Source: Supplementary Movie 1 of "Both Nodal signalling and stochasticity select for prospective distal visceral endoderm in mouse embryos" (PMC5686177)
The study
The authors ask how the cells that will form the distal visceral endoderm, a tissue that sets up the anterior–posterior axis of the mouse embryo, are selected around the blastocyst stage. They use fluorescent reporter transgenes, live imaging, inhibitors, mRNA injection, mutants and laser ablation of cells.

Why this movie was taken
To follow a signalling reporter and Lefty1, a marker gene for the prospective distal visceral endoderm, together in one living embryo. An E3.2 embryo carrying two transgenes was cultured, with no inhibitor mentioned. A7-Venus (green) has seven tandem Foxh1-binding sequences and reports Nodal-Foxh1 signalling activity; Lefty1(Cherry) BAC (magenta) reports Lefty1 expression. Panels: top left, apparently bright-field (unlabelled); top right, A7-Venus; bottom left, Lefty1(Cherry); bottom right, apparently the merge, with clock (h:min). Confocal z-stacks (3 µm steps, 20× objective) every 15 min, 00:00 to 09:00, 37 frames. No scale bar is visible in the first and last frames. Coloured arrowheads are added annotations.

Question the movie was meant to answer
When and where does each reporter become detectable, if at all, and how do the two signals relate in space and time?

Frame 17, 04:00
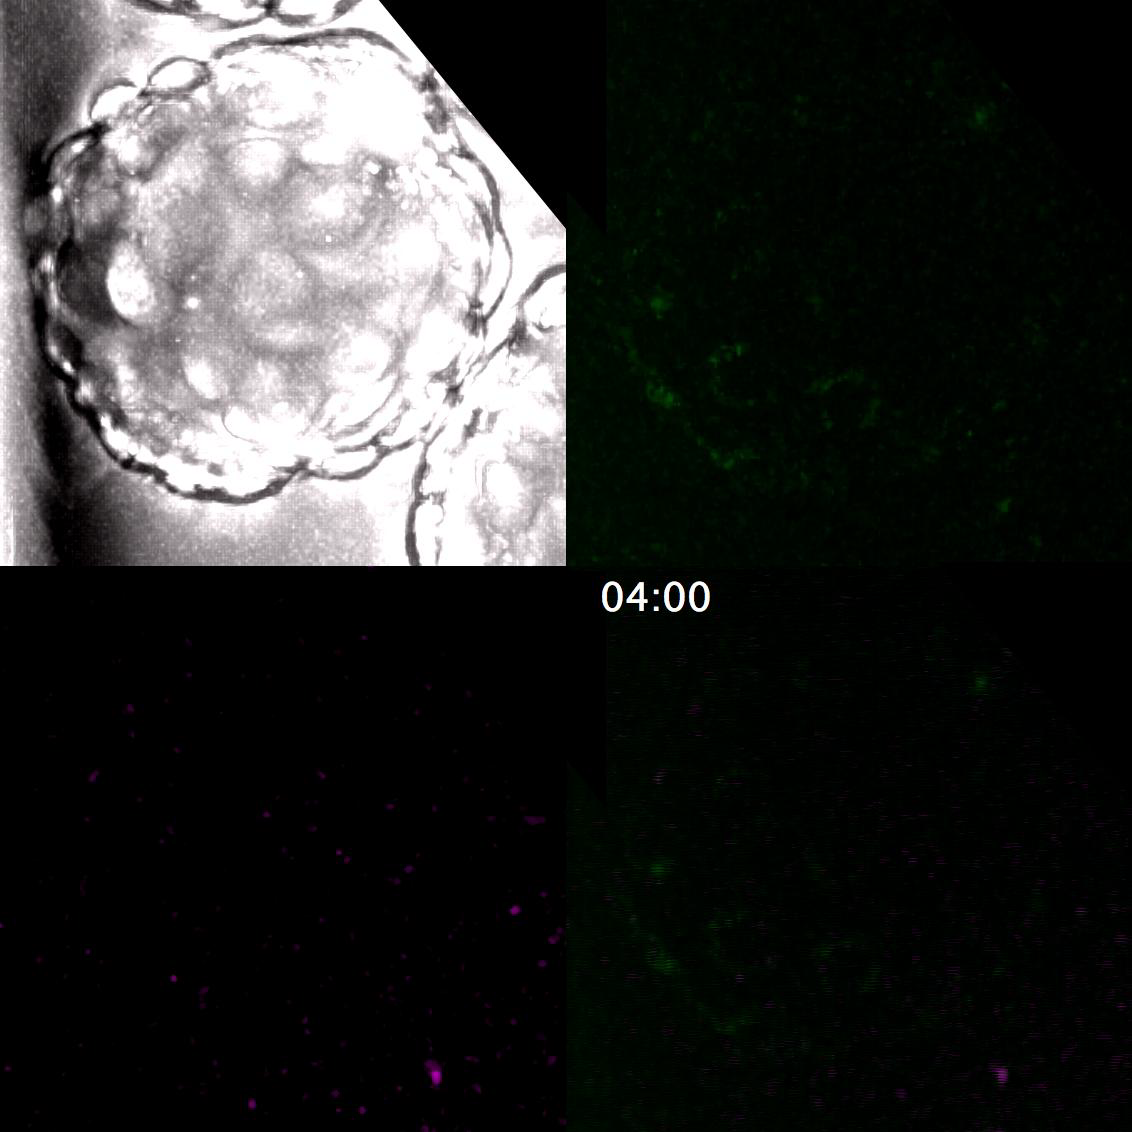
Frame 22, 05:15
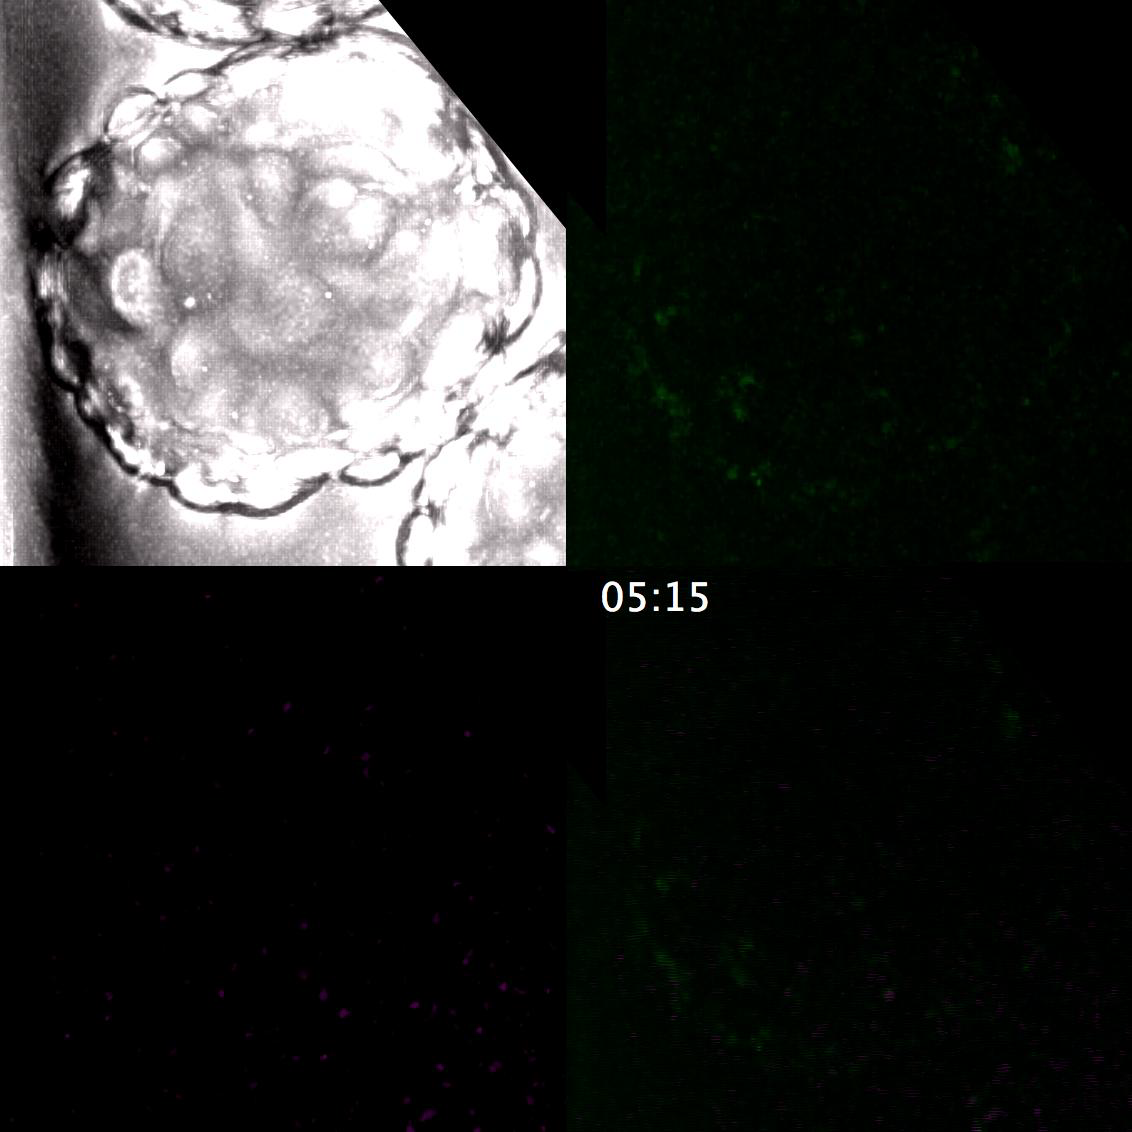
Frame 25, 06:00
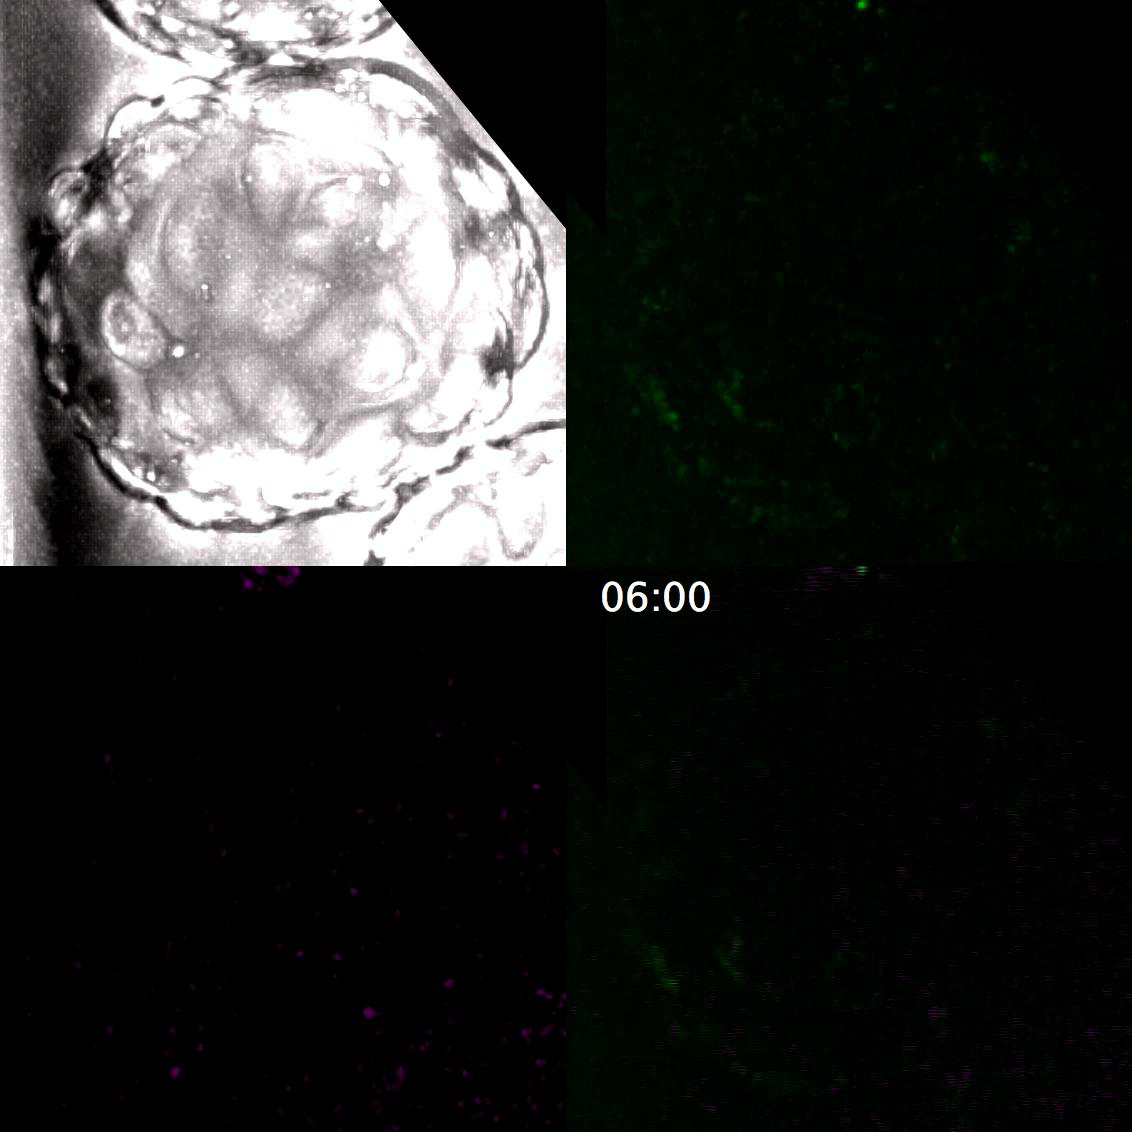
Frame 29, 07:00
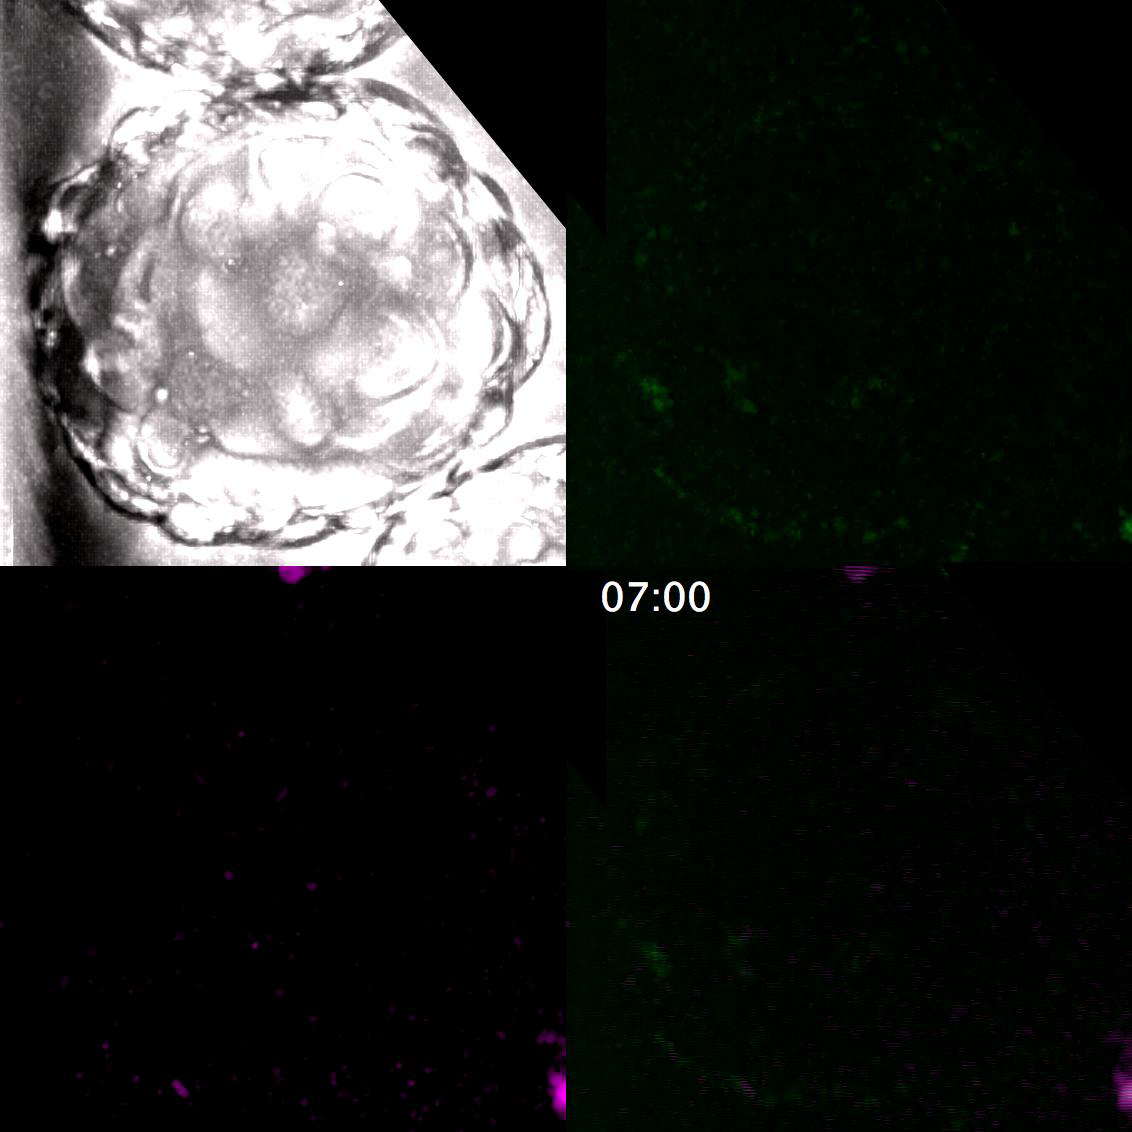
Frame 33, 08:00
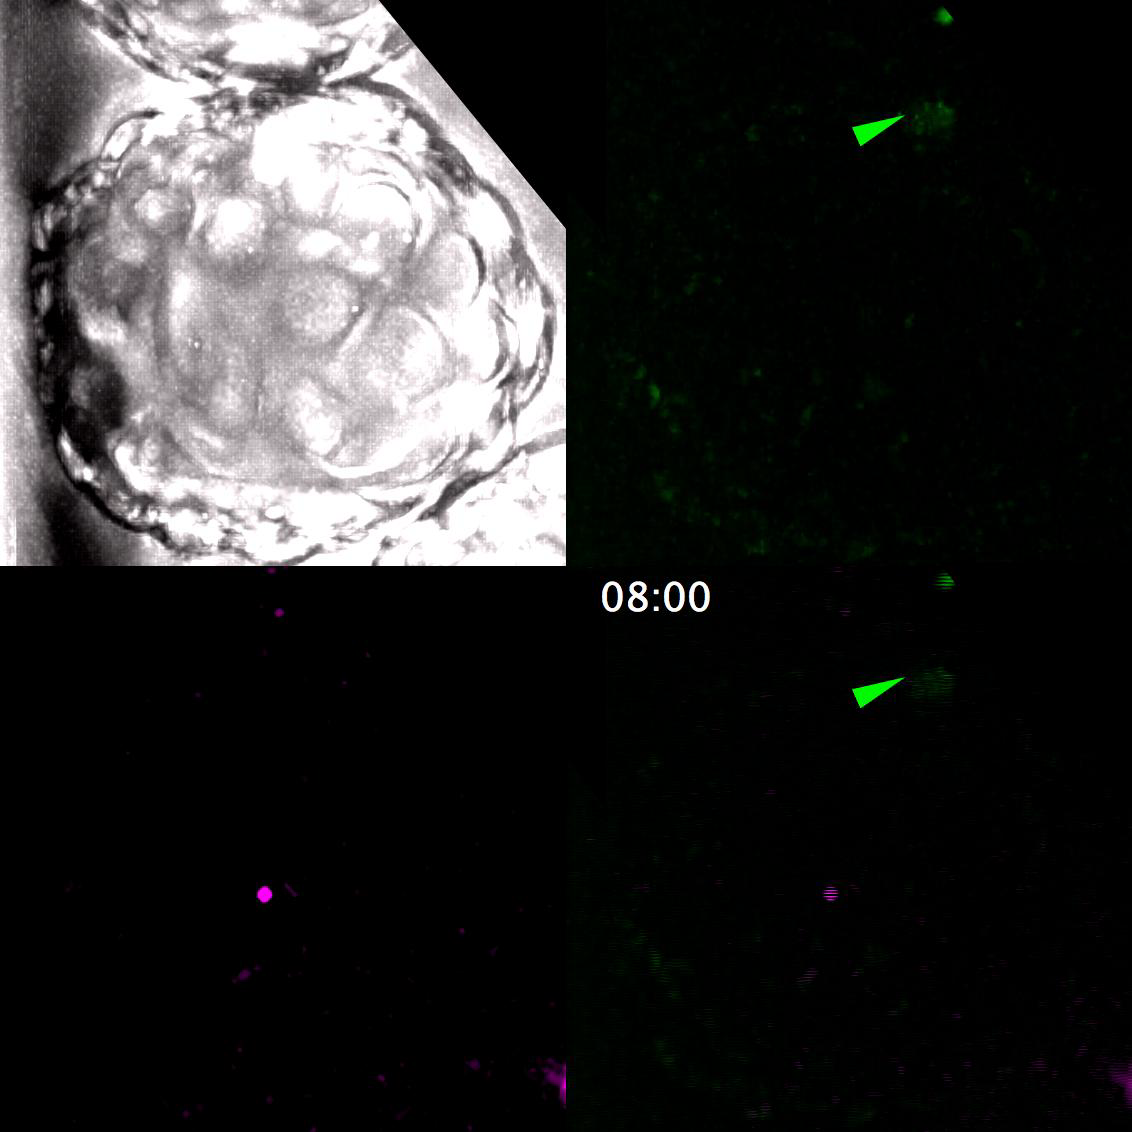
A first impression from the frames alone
Intermittent weak Venus foci in the sector where the one responding cell later switches on. Seen: from 03:30 a compact Venus focus comes and goes just inside this rim (clear at 03:45, 04:15 and 04:45). One or more foci lie further round the same rim at 05:30-06:00, and the lasting signal begins nearby at 07:15. The notes treated the focus as likely debris and did not link it to the later cell. From 05:30 the foci shift along the rim toward the later onset site, in the same rotational sense as the granules sliding along the opposite rim. Inference: the cell, or its parent, may have had weak or pulsed Foxh1-dependent activity hours before commitment, so onset could be nearer 03:30 than 07:15. Against this, stable Venus should not blink off within 15 minutes, so any flicker would have to come from focus, roll or a moving granule. The foci are also smaller than a cell and there are gaps between sightings.

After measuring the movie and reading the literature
Green specks before reporter onset are probably granules
Weak green specks do appear near where one mouse embryo cell later switches on a signalling reporter, but similar flickering specks were present in the one filmed embryo whose signalling was chemically blocked, so they are more likely background granules than an early start of the response.

What is missing comes first. No z-stack, nuclear marker, spectrum or non-transgenic embryo is available, so the specks cannot be assigned to a cell or a fluorophore. My bright-field back-tracking failed its own check.

One cell of a cultured mouse blastocyst switches on a Nodal-Foxh1 reporter late in this movie. Were faint green specks hours earlier in the same sector a prelude?

The specks are there. Above-noise signal (excess over 20) occupies the upper-right rim in 10 of 11 frames from 03:30 to 06:00, peaking at 71, and in 0 of 4 frames from 06:15 to 07:00. The later signal begins faintly at 07:15 and is cell-sized by 07:45. The drift toward the onset site rests on three frames and follows a move away.

Position is a poor argument for kinship. In frames 13-31 the onset sector has foci in 12 of 19 frames, but two opposite-rim sectors have them in 14 and 17 of 19, and no reporter-positive cell forms there.

The most useful comparison is the paper's inhibitor movie, one embryo with the same reporter plus SB431542. Brightened, it shows compact foci over the inner cell mass, with at least one detected in 94 of 94 frames and two or more in 81. They flicker, by a median of 0.28 log2 per 15 min, and the brightest rises at 6-9 h. Movie 4, with another Venus reporter, has such foci from time zero.

Not everything agrees. Movie 3 has no foci before onset, even at x6 gain, though its background looks clipped to zero. The upper-right signal flickers more (0.61 log2) than the opposite rim (0.32-0.52). The largest early focus is as big as the first onset signal. Supplementary Fig. 3a shows no visible Venus staining under inhibitor, which fits the live specks not being Venus but does not name them. Inhibitor-resistant or leftover reporter is not excluded.

Seen: specks in Movies 1, 2 and 4, including one inhibited embryo. Untested: their cause. Autofluorescence is inference; unlabelled mouse embryos do autofluoresce. The paper does not discuss the specks, and Fig. 2c, d omit the relevant times.

The early-signalling reading is not supported. I put granules at about 75%, surface debris at 15%, and true early activity near 8%. What remains is a caution about dating onset from sub-cellular specks in this recording.

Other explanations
1. Early weak or pulsed Foxh1 activity in the cell or its parent: about 8%. For: same sector, hours before; stronger flicker than on the opposite rim; the frame 16 focus (794 px above background+12) is as large as the onset signal at frames 30-31 (595-628 px); Movie 3 is clean before onset. Against: similar foci in the inhibitor embryo, 4 of 4 frames (26-29) without a focus, opposite-rim foci in 14 and 17 of 19 frames without a responding cell.
2. Debris or a dying cell at the embryo surface: about 15%, hard to separate from granules. For: spots at frames 9, 14 and 15 lie at the outer border. Against: the frame 16-21 focus projects inside the rim, though depth is unknown.
3. Noise or compression alone: about 2%. Against: excess over 20 in 10 of 11 frames.
Lineage: flow carries the frame 16 focus to panel (416,176) and the frame 24 foci to (438,217) and (463,265) by frame 33, versus the cell near (378,111). This points away from identity but is given little weight: it predicts downward motion on the opposite rim that granules there did not show.

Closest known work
PMC5686177 (opened; source): same movie, reporter onset at ~8 h; earlier foci not discussed; its inhibitor movie supplies the control. PMC12835920 (opened, passages): nearest known on cause; NAD(P)H and FAD autofluorescence measured in unlabelled mouse oocytes and NAD(P)H in embryos to blastocyst, with 405 and 488 nm lasers; differs in giving whole-embryo levels, not granules. PMC5450328 (opened, passages): Hex-tdTomato, no bearing on pre-onset foci. PMC9256688 (not opened): lipid droplets in pluripotent cells, a possible identity only. Granier et al. 2011 (not opened; cited). Left as new: only that specks in these movies can mimic early reporter signal, a caution about the recordings.

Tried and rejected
Optical flow and polar rotation: failed the opposite-rim check. Cherry-panel counterpart: at most weak noise (max 39); does not separate Venus from autofluorescence. Area above background+12: foci overlap onset frames. Flicker as proof of granules: not clean, since this sector flickers more than the opposite rim. Movie 3 peaks in frames 1-11 and Movie 4 counts in frames 1-7 include the panel labels and were ignored, as were arrowheads in Movie 1 frames 32-37.

